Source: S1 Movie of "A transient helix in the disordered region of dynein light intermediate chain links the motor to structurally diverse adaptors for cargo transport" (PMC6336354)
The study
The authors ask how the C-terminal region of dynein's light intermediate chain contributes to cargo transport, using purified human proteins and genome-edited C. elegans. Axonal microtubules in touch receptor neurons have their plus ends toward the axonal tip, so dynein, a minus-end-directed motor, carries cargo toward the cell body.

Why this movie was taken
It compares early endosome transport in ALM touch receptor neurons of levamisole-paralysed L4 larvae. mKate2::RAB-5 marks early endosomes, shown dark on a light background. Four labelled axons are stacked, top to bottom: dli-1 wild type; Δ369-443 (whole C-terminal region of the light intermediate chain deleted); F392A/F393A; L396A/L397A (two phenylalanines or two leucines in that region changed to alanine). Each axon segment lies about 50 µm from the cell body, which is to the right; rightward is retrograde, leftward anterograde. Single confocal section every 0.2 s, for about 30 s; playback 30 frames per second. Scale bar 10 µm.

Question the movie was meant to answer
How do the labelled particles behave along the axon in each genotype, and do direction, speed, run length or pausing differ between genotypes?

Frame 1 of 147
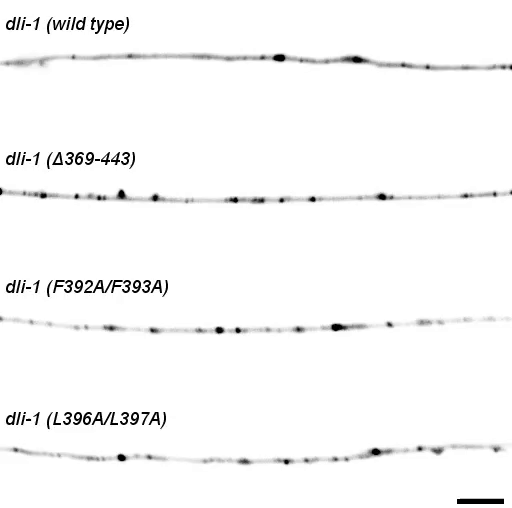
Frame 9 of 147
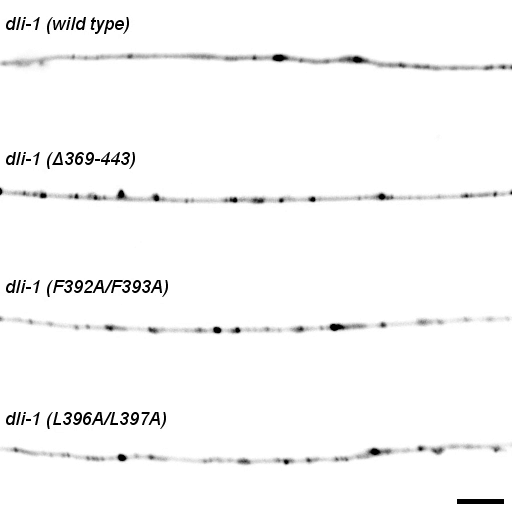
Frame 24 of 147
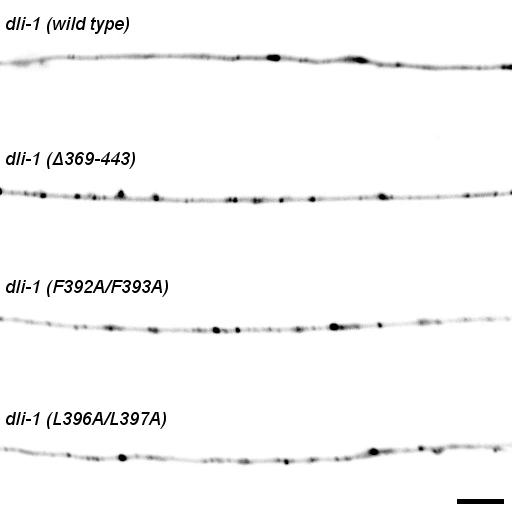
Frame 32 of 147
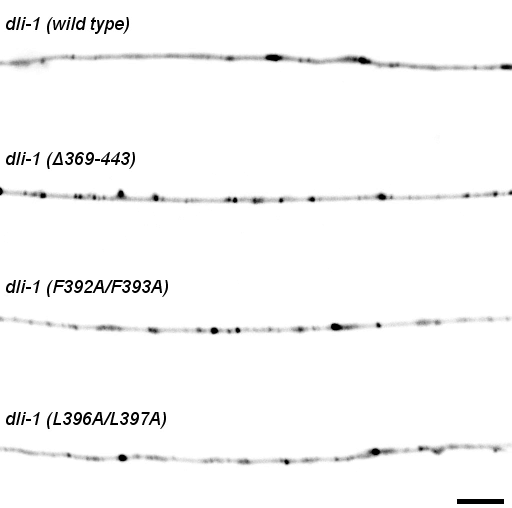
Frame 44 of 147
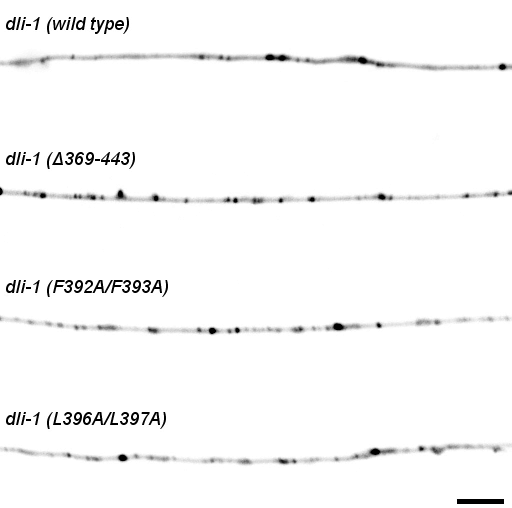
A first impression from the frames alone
Several-micrometre retrograde runs persist without the whole C-terminal region. Seen: small endosomes travel toward the cell body early (about frames 1-12), again at frames 32-44, and for at least 7 µm at about frames 116-140, passing parked neighbours. Established elsewhere: the helix in this region contacts several adaptors and supports processive dynein motility. Inference: a residual adaptor contact, adaptor-independent or dynactin-only engagement, riding on another organelle, or a local microtubule of reversed polarity could carry these runs.

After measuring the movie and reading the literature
A few endosomes still head home without dynein's tail
In one worm nerve fibre whose dynein lacks the tail that grips cargo adaptors, two or three endosomes still moved micrometres toward the cell body, which the source paper already shows, plots and discusses as residual movement that may come from leftover maternal protein.

What cannot be tested comes first: nothing here removes dynein, removes maternal protein or shows microtubule polarity, so the cause of these runs is open. One Δ369-443 axon was available, and the other movie has neither this strain nor this cargo.

Axonal dynein hauls early endosomes to the cell body, partly through adaptors that bind a helix in the tail of its light intermediate chain. In the axon lacking that tail, two traces clearly move toward the cell body. The safest stretch is 2.5 µm, frames 116-126, which a tracker without preset end points follows on its own. By eye and with preset ends, this run continues at the same slope through a parked cluster to 8.3 µm by frame 141; only 0.07% of the same path shapes placed elsewhere in this axon score as well. A swap with a parked endosome inside the cluster is not excluded, so the reader's 'at least 7 µm' is probable, not shown. The two early runs look like one endosome that paused. A third, faint track near the tip failed the same test and is dropped. The free tracker missed the early trace, and it found few of the runs visible in wild type, so its counts cannot compare genotypes.

The result is already in the paper. Fig 6F appears to show this same axon. Fig 6G-I report about 0.11 of particles moving retrogradely across 15 mutant axons, against 0.36 in wild type, with mean retrograde segments of about 1.5 µm at 0.63 µm/s. S8A agrees. The Discussion names the residual movement and offers two readings: dynein still forms some processive complexes without this contact, or wild-type maternal DLI-1 persists. The first reader did not list the maternal reading. Fig 5B and the Methods show that the animals are homozygous offspring of heterozygous mothers, and another paper invokes maternal persistence in the same neurons. The heavy chain is not reduced.

Residual dynein is the best explanation, about 80%, by inference; whether it is maternal or tail-independent is undecided. Anterograde runs share the stretch, which makes a reversed microtubule less likely but does not exclude it. Hitchhiking on another organelle is untestable with one label.

Little is left as new. That this run exceeds the mutant averages is a comparison with one hand-picked trace, and those averages show length and speed reduced. Destroying maternal DLI-1 in this strain and imaging again would decide the matter.

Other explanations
Misjoined tracks. For the 2.5 µm before the cluster, about 2%: the free tracker follows it without anchors and the donor loss lasts. For the full 8.3 µm, about 15%: a swap in the parked cluster is possible.
Drift or stretching: under 1%; parked puncta move 1.5 px or less, to the left at x 120.
Reversed microtubule with a kinesin: about 5%; anterograde runs use the same stretch (x 95 to 50, frames 45-75), but a mixed bundle would allow both and no comets were imaged.
Riding on another organelle: about 10%; one label only, untestable, and it would still probably need dynein.
Tip-side clustering: 2 traces in one axon carry no weight.

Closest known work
PMC6336354 (source; opened): same finding, by eye the same axon, same two explanations. Left as new: only that individual runs exceed the mutant mean, which is a selected comparison.
PMC5997755 (opened, passages): dli-1(js351) from heterozygous mothers, ALM mitochondria; weak phenotype ascribed to maternal DLI-1. Different allele, cargo and readout.
PMC5841405 (opened, passages): LIC1 helix-1 peptide competes away Hook3 motility nearly completely at 100 µM or more, and inhibits BICD2 motility; in vitro, no axonal deletion.
PMC7655957 (opened, first 12,000 characters and a word search): adaptors bind the helix with 1.5 to 15 µM affinity; no tail-deleted axons in the part read.

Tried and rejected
The faint tip track (x 2-18): dropped, no better than 12.6% of arbitrary placements. 'No backward steps' as evidence: dropped, favoured by anchoring. Frames 1-12 and 32-44 as two endosomes: probably one with a pause. Genotype comparison from counts: rejected, one axon each and the trackers miss visible runs or count wobble. Drift and frame shuffle as causes: rejected. S2: wrong cargo and genotype.

